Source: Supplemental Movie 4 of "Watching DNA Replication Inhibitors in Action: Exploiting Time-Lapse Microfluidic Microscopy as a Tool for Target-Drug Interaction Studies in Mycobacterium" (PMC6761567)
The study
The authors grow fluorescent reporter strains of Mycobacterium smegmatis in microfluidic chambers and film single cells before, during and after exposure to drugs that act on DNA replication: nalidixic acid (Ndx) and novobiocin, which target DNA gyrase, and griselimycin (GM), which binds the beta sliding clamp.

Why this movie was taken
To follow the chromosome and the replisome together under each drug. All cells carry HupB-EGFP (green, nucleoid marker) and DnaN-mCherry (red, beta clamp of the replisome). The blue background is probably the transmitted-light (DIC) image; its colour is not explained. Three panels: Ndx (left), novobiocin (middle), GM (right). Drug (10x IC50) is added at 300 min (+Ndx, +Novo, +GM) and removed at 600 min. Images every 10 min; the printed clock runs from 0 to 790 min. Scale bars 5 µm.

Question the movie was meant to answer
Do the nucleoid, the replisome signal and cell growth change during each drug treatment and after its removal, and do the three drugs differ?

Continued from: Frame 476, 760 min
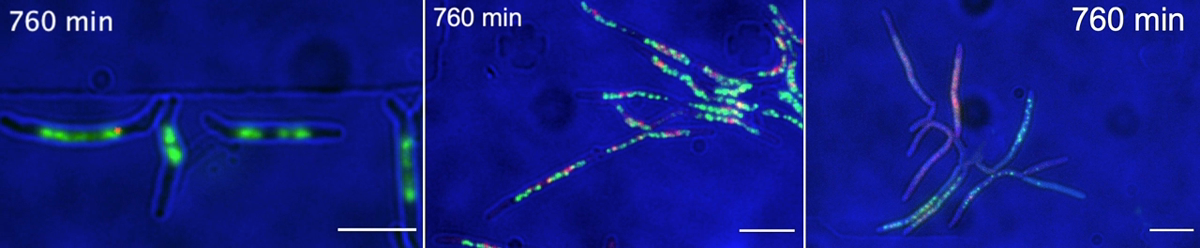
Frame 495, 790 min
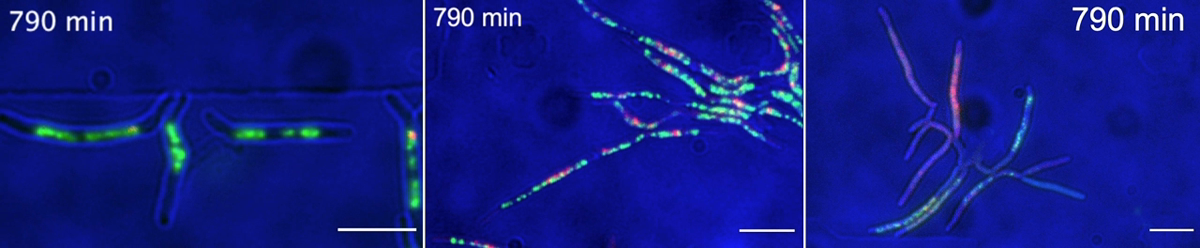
Recovery from nalidixic acid now reaches the cell that had lagged. Its two compact HupB lumps open into a chain of smaller clusters about a third longer, and its free pole advances about 0.5 µm. The left cell's HupB lengthens by roughly a quarter and separates near its middle at 790 min, while its DnaN focus persists at the advancing inner end. The edge cell regains DnaN by 780 min. Relief of gyrase trapping and break repair probably let chromosomes decompact and forks reload; sharper focus at 790 min exaggerates the beading, so the central gap is not proof of segregation.

After novobiocin, the long cell pushes its HupB out by over 1 µm and keeps several DnaN foci, consistent with renewed replication and growth.

After GM, the cells split further. The upper cells remain without clear HupB beads and diffuse DnaN rises in both, most in the upright one. The right-hand cell is left with an even HupB haze and little DnaN. In the lower bundle, beads persist and DnaN rises in patches over them, which could be clamps loading onto DNA or the same accumulation. Some tips still creep outward. Within this movie, washout restores chromosome organisation best after novobiocin, later and incompletely after nalidixic acid, and least consistently after GM.

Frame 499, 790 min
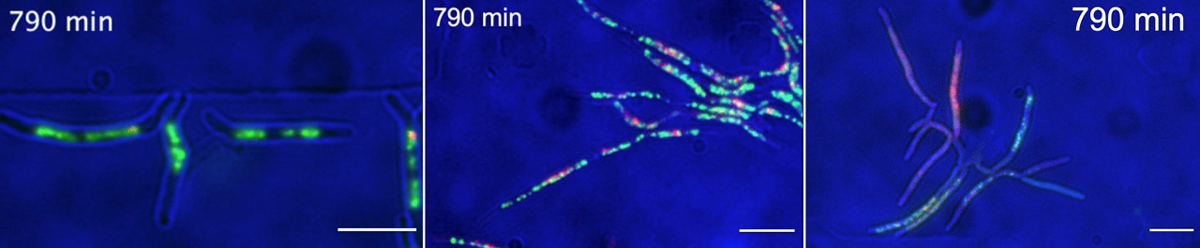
The cells have not moved on biologically: the clock still reads 790 min, and HupB, DnaN and cell outlines are unchanged, so this is the same endpoint and adds nothing on the pace of recovery.

The endpoint does show how unequal the outcomes are. After GM, the upper and curved cells lack HupB beads and hold diffuse DnaN along their length, and the right-hand cell is an even HupB haze with little DnaN, but the lower bundle and the upright right-hand branch keep beaded HupB. Griselimycin therefore leaves sister lineages with unequal fates, perhaps depending on whether forks were running when the clamp was blocked. The Ndx survivors still have long HupB-free ends, so their chromosomes have not refilled the envelope, and one sister is a ghost. Novobiocin-treated cells carry beaded HupB along most of their length with several DnaN foci. With one small group of cells per drug, this ranking remains provisional.

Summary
*M. smegmatis* couples envelope growth to chromosome copying: HupB-EGFP reports nucleoid organisation, and concentrated DnaN-mCherry reports loaded clamps, usually at replisomes. From 0 to 290 min, drug-free cells elongated and divided in every panel, several by V-snapping; HupB stayed beaded and extended, while DnaN foci came and went as expected between replication rounds.

Nalidixic acid merged and compacted HupB, removed most DnaN foci and stopped growth within 10–30 min, probably because gyrase trapped on cut DNA broke or blocked forks. Novobiocin clumped HupB more gradually, while many foci persisted and growth slowed but continued; one cell divided at 490–520 min. Griselimycin cells kept growing and dividing; their weak DnaN foci disappeared by 320 min, and HupB became disorganised in some cells from about 430 min.

After removal at 600 min, novobiocin cells regained DnaN from 620 min, then spread HupB and elongated. One nalidixic acid-treated cell probably lysed between 710 and 720 min; other cells began to elongate and decompact from about 680–720 min and some regained DnaN at 760–790 min. Several griselimycin cells lost HupB beads and filled with diffuse DnaN from about 720 min.

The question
Partly answered: all three drugs change nucleoid, replisome signal and growth or its pattern, and they differ. The 240 and 470 min frames show the contrast: nalidixic acid gives compact HupB, mostly absent DnaN and arrest; novobiocin gives clumped HupB with retained DnaN and slowed growth; griselimycin gives continued growth and division without DnaN foci and with HupB fading in some cells. The 640 and 790 min frames show prompt recovery after novobiocin, late and incomplete recovery after nalidixic acid, and HupB loss with diffuse DnaN in several griselimycin cells. Griselimycin's effect on replisomes is suggestive only, because these foci were weak before drug; in the paper's companion griselimycin movie, polymerase Alpha and DnaN foci also give way to diffuse signal during treatment. Focus shifts, one small lineage group per drug and no untreated control after 300 min limit the comparison.

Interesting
Griselimycin-treated relatives diverge: upper cells lose HupB beads and accumulate diffuse DnaN, while the lower bundle keeps beads at 790 min. The upper cells' chromosomes may have been degraded, perhaps depending on replication stage at exposure; against general loss, ParB foci, which mark origins, persist in the companion griselimycin movie. I am fairly sure of the divergence, unsure of DNA loss. Test with a DNA stain, a second nucleoid marker and tracking of replication stage.

Envelope growth and division can outlast chromosome extension: the HupB-poor curved griselimycin cell's side arm lengthened by about 1 µm by 520 min, and the long novobiocin cell divided and grew HupB-free ends of about 2 µm. Existing proteins and stable transcripts may sustain it. Moderately sure, since pushing could contribute. Test with a fluorescent D-amino acid wall label plus a DNA stain.

The edge nalidixic acid-treated cell repeatedly shows DnaN between compact HupB lumps, clearest at 620–670 min, yet loses it by 680 min, before its DNA spreads. Clamps may load at repair sites or restarting forks. Low confidence, because focus varies and the signal comes and goes. Test with z-stacks, RecA and replicative polymerase or helicase reporters, and repair mutants.

